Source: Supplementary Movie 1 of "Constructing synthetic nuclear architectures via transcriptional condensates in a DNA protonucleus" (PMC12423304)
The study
The authors build cell-free, micron-sized droplets from long single-stranded DNA polymers, with an adenine-rich core and a thin thymine-rich shell, as simplified mimics of a crowded cell nucleus. They add short DNA templates and T7 RNA polymerase and study how transcribed RNA behaves in this DNA-rich setting. No living cells are involved.

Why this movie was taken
It is a basic test of the transcription system. About 10% of the core polymer carries the T7 promoter sequence, to which a template (Tx*) is hybridized. The template codes for a simple RNA not designed to condense. T7 RNA polymerase and nucleotides are added, including a small fraction of UTP-Atto488 (green), which labels RNA as it is incorporated; unincorporated UTP-Atto488 is also fluorescent. Confocal microscopy, one green channel, one panel, after an opening title card with a scheme. The round objects are protonuclei. Printed clock, apparently h:min:s, reading 02:15:00 in the last frame; frame interval not stated. Scale bar 10 µm.

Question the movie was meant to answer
Does transcription occur in this system, and where and how does the green signal change over time?

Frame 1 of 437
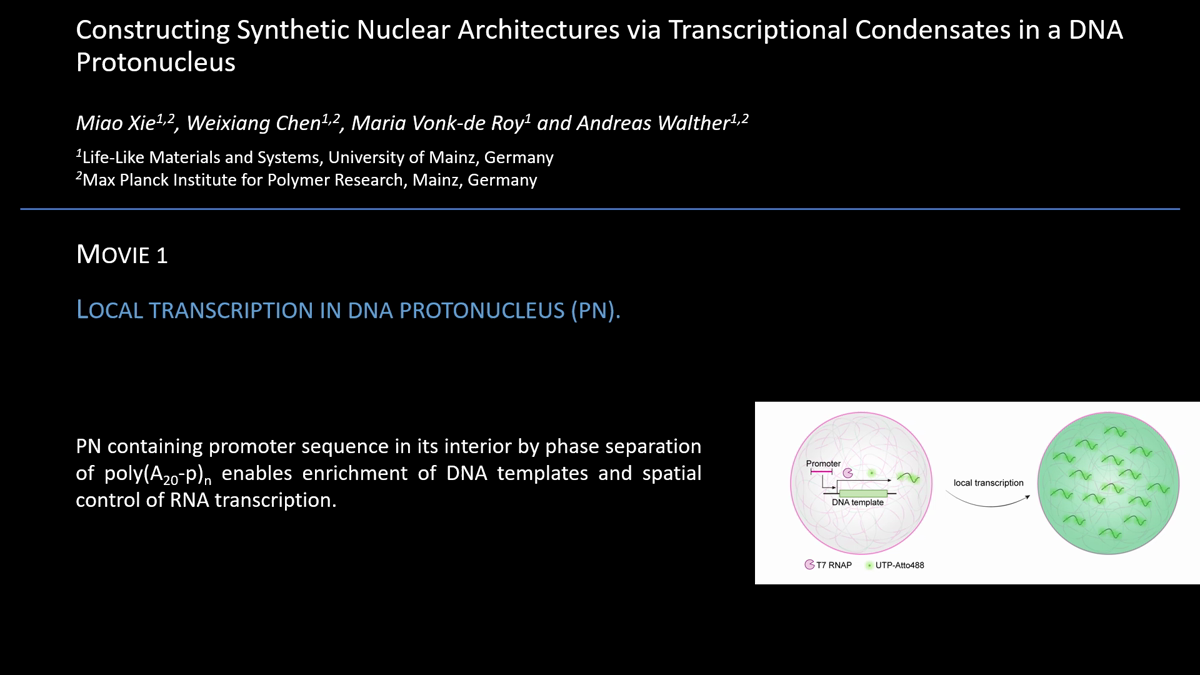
The protonucleus is a cell-free droplet of long single-stranded DNA, with an adenine-rich core inside a thin thymine-rich shell. About a tenth of the core polymer carries the T7 promoter strand, and the template Tx* hybridizes to it, which should hold the genes inside the droplet. T7 RNA polymerase, a single-subunit enzyme of about 99 kDa, has to get through the shell and the crowded DNA mesh, bind the double-stranded promoter and polymerize NTPs that diffuse in from outside. Some of the uridines it adds carry Atto488, so RNA becomes fluorescent as it is made.

The experiment asks whether the enzyme works in this setting and whether its product stays where it is made. Local synthesis should raise the signal inside the protonuclei first, and the balance between synthesis and escape should then set how much spreads into the surroundings. Free UTP-Atto488 also fluoresces, so a static glow would not prove transcription; the rise over time is what matters. Dye slowly partitioning into the DNA could mimic such a rise.

No protonuclei have been imaged yet: this title card shows only the authors' scheme, in which RNA fills the core evenly. That is their model, and the starting state is still unknown.

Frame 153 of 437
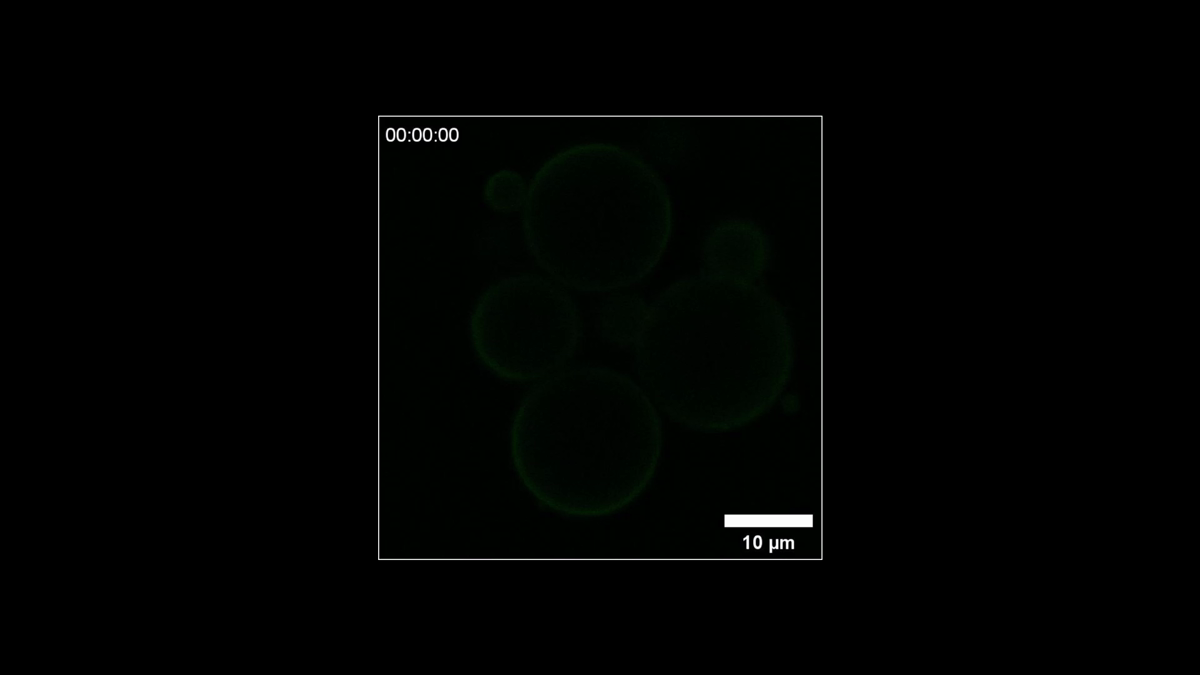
At the clock's zero, the protonuclei hold little labelled RNA, and what signal they have sits at their edges. The four large ones, roughly 12 to 18 µm across, carry a faint rim around cores barely brighter than the surroundings. Free UTP-Atto488 therefore isn't strongly concentrated in the DNA core at the start, which makes later core brightening easier to credit to RNA, though slow dye uptake remains possible.

The rim could be the first transcripts: T7 RNA polymerase entering from outside would meet the outermost promoters first, and the dense DNA may slow it there. Labelled nucleotide sticking to the shell would look the same, and one time point can't separate them. Clock zero may also fall some minutes after enzyme was added.

The protonuclei touch yet stay separate and round, probably because the thymine-rich shell keeps their cores from fusing. Whether the signal moves inward is the next test.

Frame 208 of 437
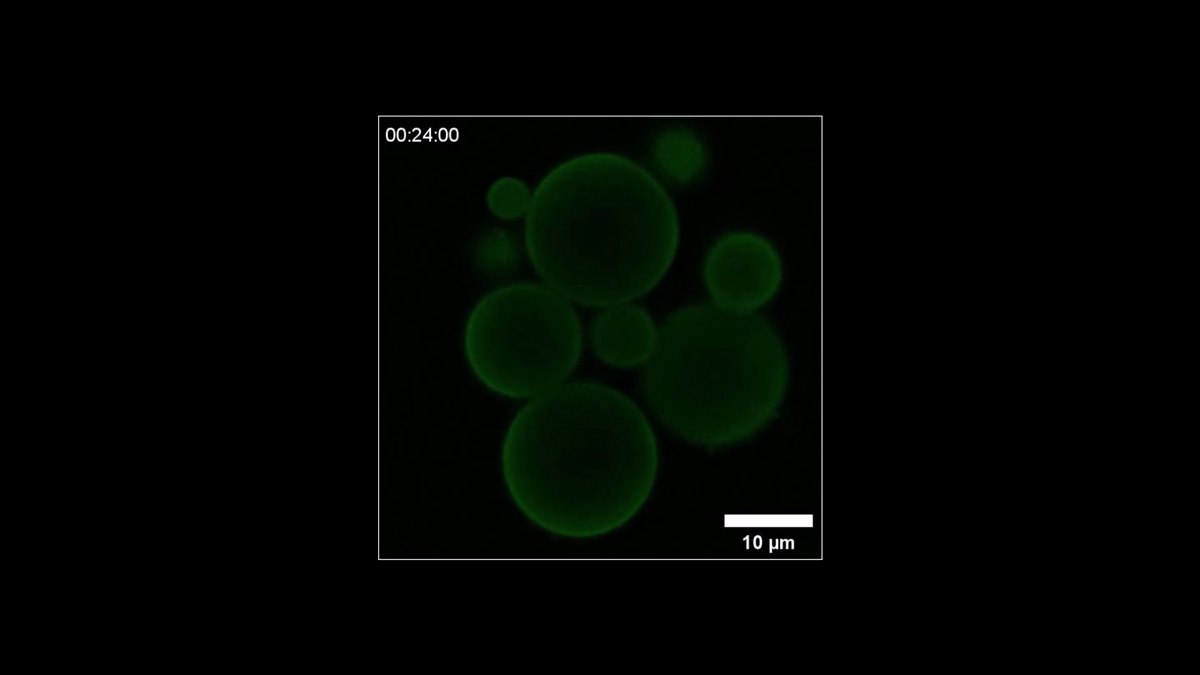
The protonuclei are gaining labelled RNA, and the signal builds from the surface inward. The first minute adds little; by 11 minutes the rims are about twice as bright while the centres of the upper and lower large ones have hardly changed, and only afterwards do those centres begin to rise. By 24 minutes the signal grades from a bright edge to a centre a third to a half as bright in three of the large droplets. The smallest are filled almost throughout, while the roughly 9 µm one still has a dimmer centre, as expected if the length of the inward path sets the delay. The large right-hand one has a soft edge, so it is probably cut off its equator.

A freely diffusing nucleotide should cross these droplets within seconds, so the delay fits T7 RNA polymerase being held back as it binds DNA on its way in. RNA made near the edge and creeping inward, or dye that binds DNA, remains possible.

The surroundings stay dark, so the label is strongly enriched inside, though diluted RNA that escaped might not show. The upper and lower protonuclei widen by about 3%, and neighbours' centres move apart by as much, which suggests slight swelling; larger, opposite size changes in the others come from a focal shift.

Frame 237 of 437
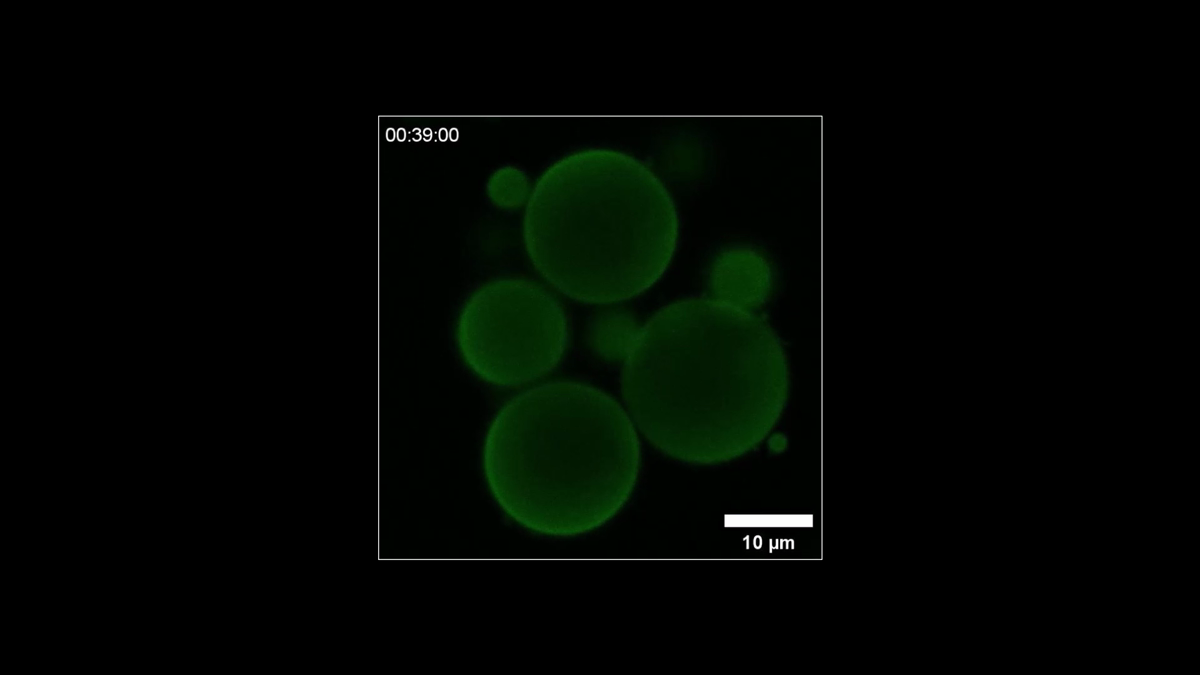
The protonuclei keep accumulating labelled RNA, and the centres of the large ones now rise as fast as their edges. Between 24 and 39 minutes the upper and lower centres more than double, standing well above the dark surroundings at about half the edge signal, but the absolute gap between edge and centre hardly changes. There is no sign of a plateau. The core therefore looks like a late starter that now accumulates label at the same pace, not like a place where transcription runs slower.

T7 RNA polymerase finishes a short template within seconds to minutes in free solution, so this long rise probably reflects repeated rounds of transcription, with enzyme now reaching inner promoters. RNA spreading steadily inward from an active outer zone could also raise all depths together, and dye uptake still isn't excluded.

The large right-hand protonucleus now shows a sharper outline, a bigger cross-section and a dim centre, supporting the off-equator reading. Its left-hand neighbour has moved the other way, so its fuller core may partly be sectioning. The upper and lower ones keep their width, near 18 µm, but the centres of the neighbouring large droplets move another 2% apart, so slight swelling may be hidden by the change of plane.

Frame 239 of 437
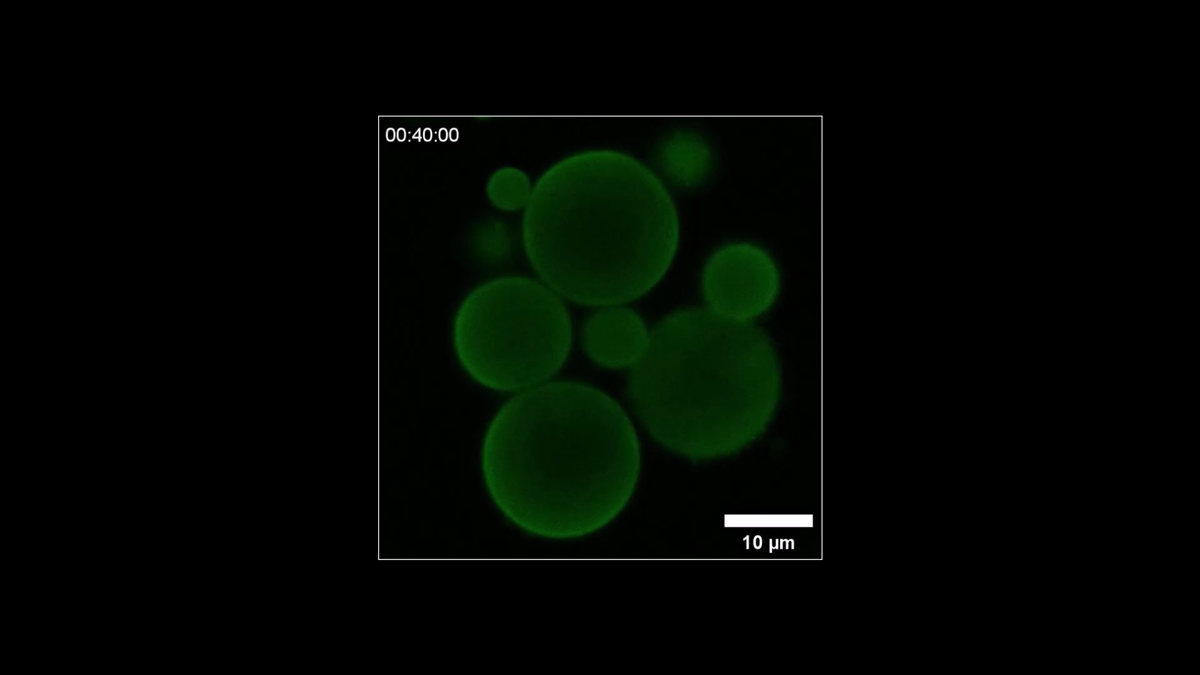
The protonuclei have barely changed their RNA content in this single minute, as expected when accumulation takes tens of minutes. What differs is the plane: several small protonuclei sharpen or widen, the large right-hand one shrinks from about 19 to 17 µm with a softer edge, and the tiny one beside it almost disappears. Simultaneous growth and shrinkage, with the spacing between droplets unchanged, argues for a focal shift, not swelling, fusion or dissolution.

The new plane still offers a useful comparison. The protonucleus touching the large right-hand one, now better focused at nearly 9 µm, keeps a centre more than three quarters as bright as its edge, whereas the steadily focused 18 µm ones have centres only about half as bright as theirs. That size dependence fits slow inward progress of T7 RNA polymerase or RNA, though slow dye uptake would scale similarly. The more even filling this small droplet showed a minute ago was partly off-equator sectioning. The apparent filling of the large right-hand core is likewise not evidence of faster transcription.

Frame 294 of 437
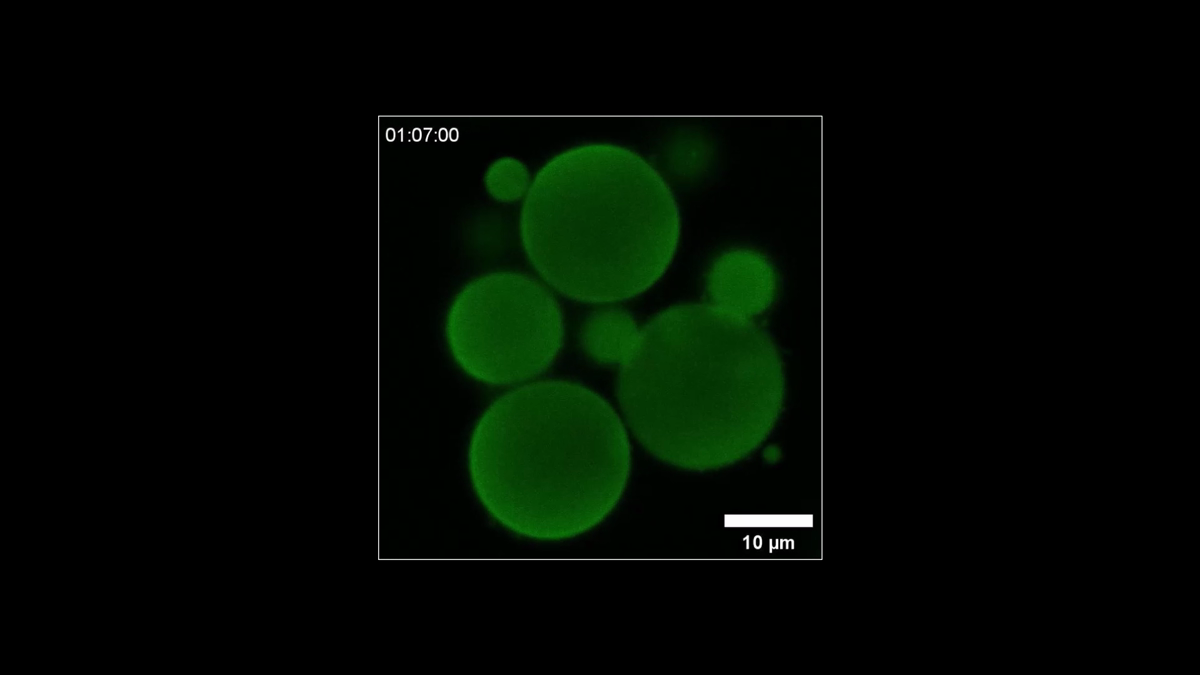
The protonuclei continue to gain labelled RNA at a steady pace, at the centre as well as the edge. By 67 minutes the two large ones in steady focus are clearly brighter throughout, and their centres have risen from about half to about 70% of the edge signal. The absolute gap between edge and centre narrows only a little, so the cores are accumulating at much the same rate as the edges while still carrying their early shortfall. Focus shifts repeatedly, but there is no plateau.

Protonuclei from about 7 to 18 µm gain label at rates within about 10% of one another. Delivery limited by the surface should favour the small ones, so this fits T7 RNA polymerase now working throughout the core volume. Inward spread of RNA, or slow dye binding throughout the DNA, isn't excluded. The largest protonucleus is the dimmest of the large ones, but it lags at its edge and not its centre, so a longer inward path doesn't explain it.

The surroundings stay dark, so label remains strongly enriched inside, perhaps by the crowded DNA mesh or weak pairing with it. The two large ones widen by about 2%, and the centres of neighbouring droplets move about 3% apart, which brighter edges could not cause; modest swelling is likely.

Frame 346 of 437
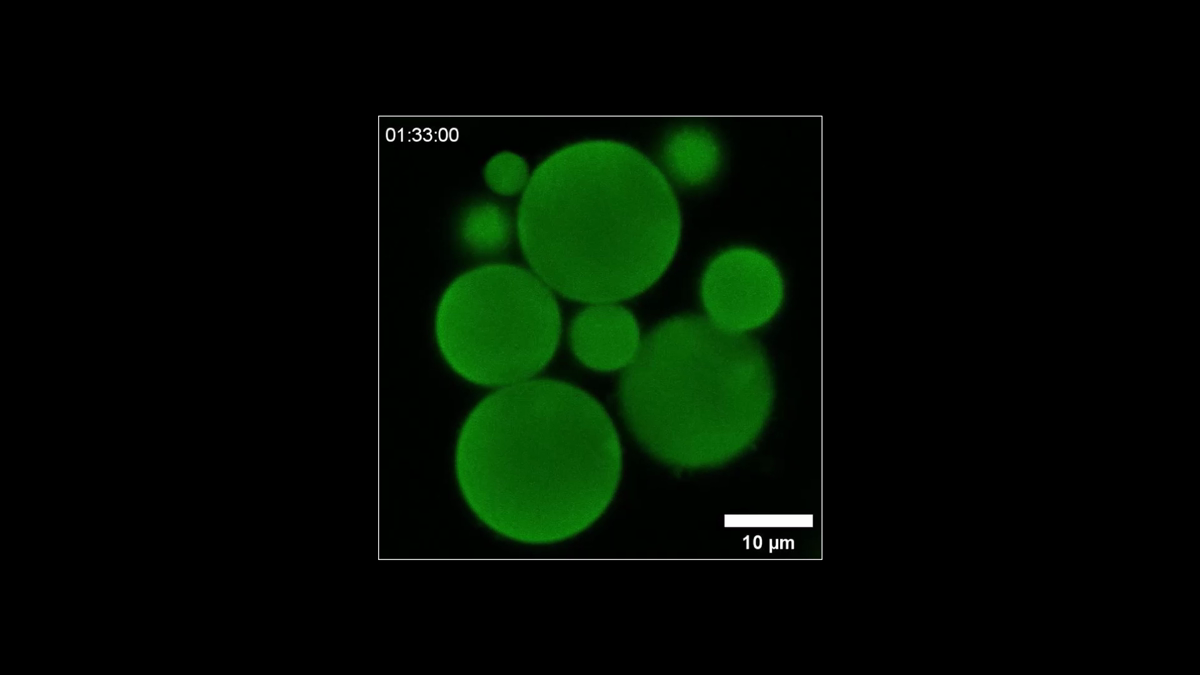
The protonuclei keep accumulating labelled RNA at an undiminished rate, and the large cores are filling more evenly. The upper and lower large ones brighten throughout by 93 minutes, with centres now just over 80% as bright as their edges. Inner promoters have probably become active, RNA made further out has spread inward, or both. The rise shows no plateau, so T7 RNA polymerase apparently still has nucleotides.

The smaller protonuclei in focus are the brighter ones: the central 8 µm one exceeds the upper and lower large ones by nearly 10%, and the 9 µm one by about 20%. Since all have been gaining at similar rates, this lead probably dates from the start, when small cores filled with less delay.

A focal shift near 76 minutes brings small protonuclei into view and narrows the largest. The upper and lower ones nevertheless widen by about 3% over the interval, and the centres of neighbouring droplets move apart by about 2% with no jump at the shift. Modest swelling is therefore the likelier reading, perhaps as charged RNA and its counterions draw in water.

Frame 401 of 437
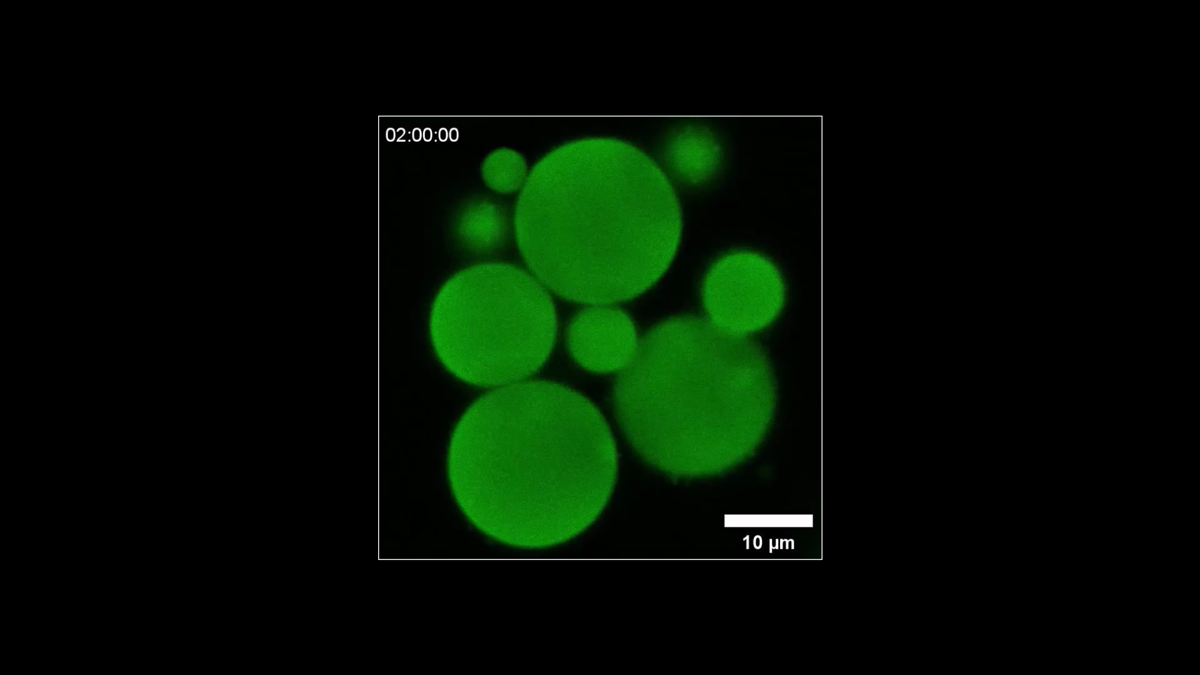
The protonuclei still gain labelled RNA two hours in, through the large cores and the smaller ones alike, with no plateau. The rise in the focused droplets slows by roughly a quarter to a third after about 1:45, perhaps as nucleotides or enzyme activity begin to run down, though a slow focus drift may contribute. T7 RNA polymerase therefore probably remains active on its retained templates. Diffusion alone should have equilibrated free UTP-Atto488 long ago, so passive uptake would need very slow binding to DNA. This movie has no enzyme-free control to exclude that.

The RNA is spread smoothly in most protonuclei, with a shallow central dip in the large ones and no bright condensates, as expected for a transcript not designed to condense. The exception is a faint, soft brighter patch in the right-hand protonucleus, near its small neighbour, most visible when that droplet is cut off its equator. The surroundings stay dark.

The upper and lower large protonuclei widen by about another 2%, and droplet centres move apart by the same amount. The small and right-hand ones change width with the focal plane, but the spacing doesn't depend on it, so swelling is supported.

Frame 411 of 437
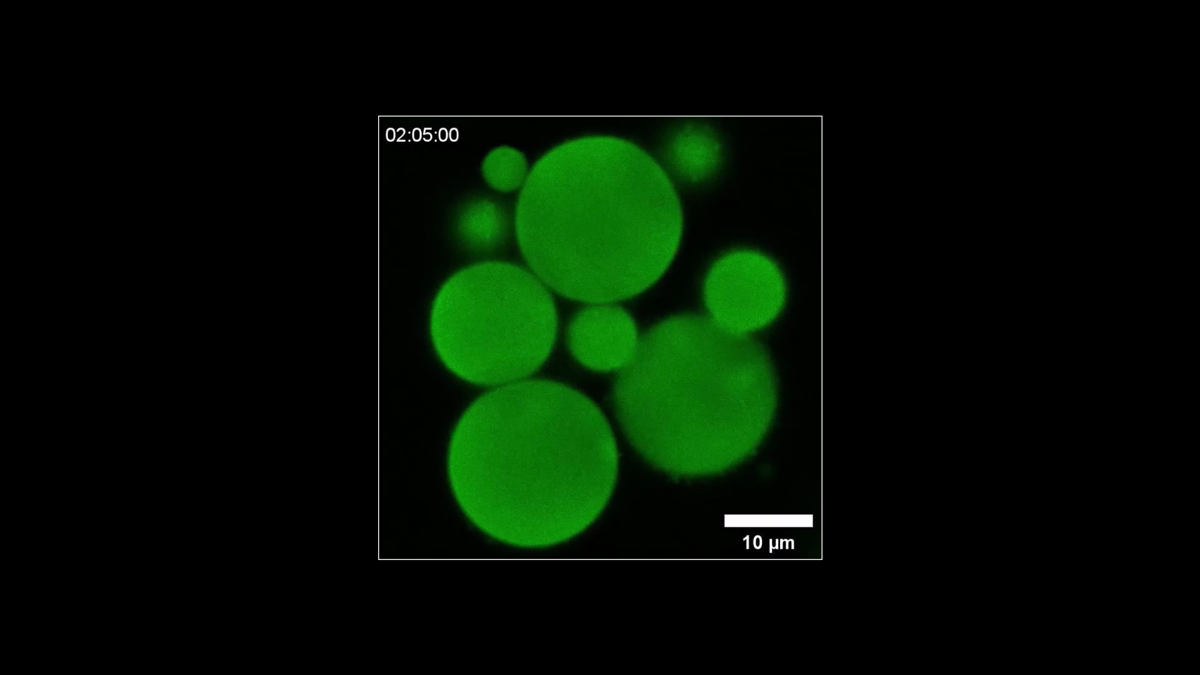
The protonuclei go on gaining labelled RNA over these five minutes: the signal rises by about 3 to 4% in every focused droplet, large or small, well beyond the minute-to-minute scatter and as fast as in earlier stretches. T7 RNA polymerase is therefore probably still transcribing, and nothing here marks the start of a plateau. Such a short interval says little about whether the rate is changing.

The labelled RNA stays concentrated inside, with dark surroundings and a shallow central dip still present in the upper and lower large cores. Mixing across the largest cores is therefore either slow or balanced by continued synthesis nearer the edge.

The large right-hand protonucleus keeps its faint, soft brighter patch near its small neighbour. It doesn't sharpen or grow, so it is more likely out-of-focus light from material above or below than an RNA condensate. Sizes are unchanged within error, too short a test for slow swelling.

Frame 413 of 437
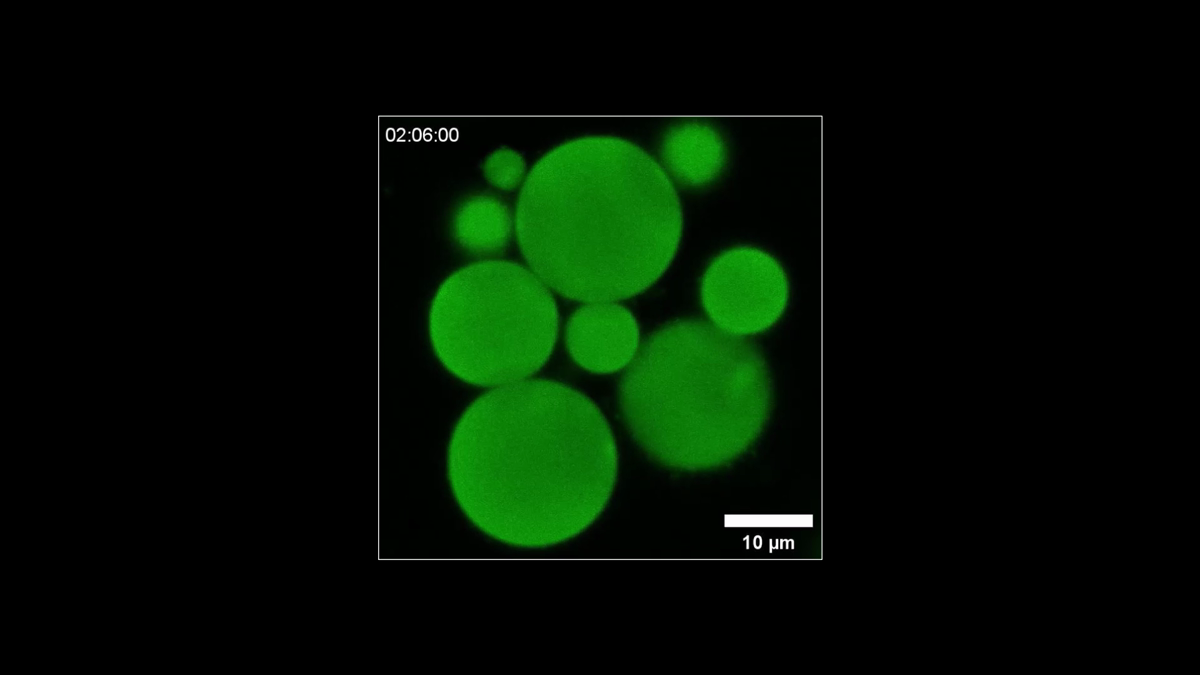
The protonuclei probably changed little in RNA content or size during this minute; what changed is the plane through them. The two blurred small ones brighten abruptly, and the 8 to 10 µm ones widen slightly and sharpen. Meanwhile the large right-hand one narrows from about 18.5 to 17 µm and the tiny one dims. The upper and lower large ones stay the same width but brighten about four times more than a usual minute adds, as the others do, so most of that step is optical too. Transcription could not fill some droplets within a minute while shrinking others.

The new section shows that the small protonuclei hold labelled RNA more densely than the large cores, with little central dip. A shorter inward path for T7 RNA polymerase, giving an earlier start in the core, still fits.

The patch in the right-hand protonucleus is now somewhat more distinct. Because this coincides with the focal shift, it may be a local RNA-rich spot or neighbouring material nearer the new plane, not a newly formed condensate.

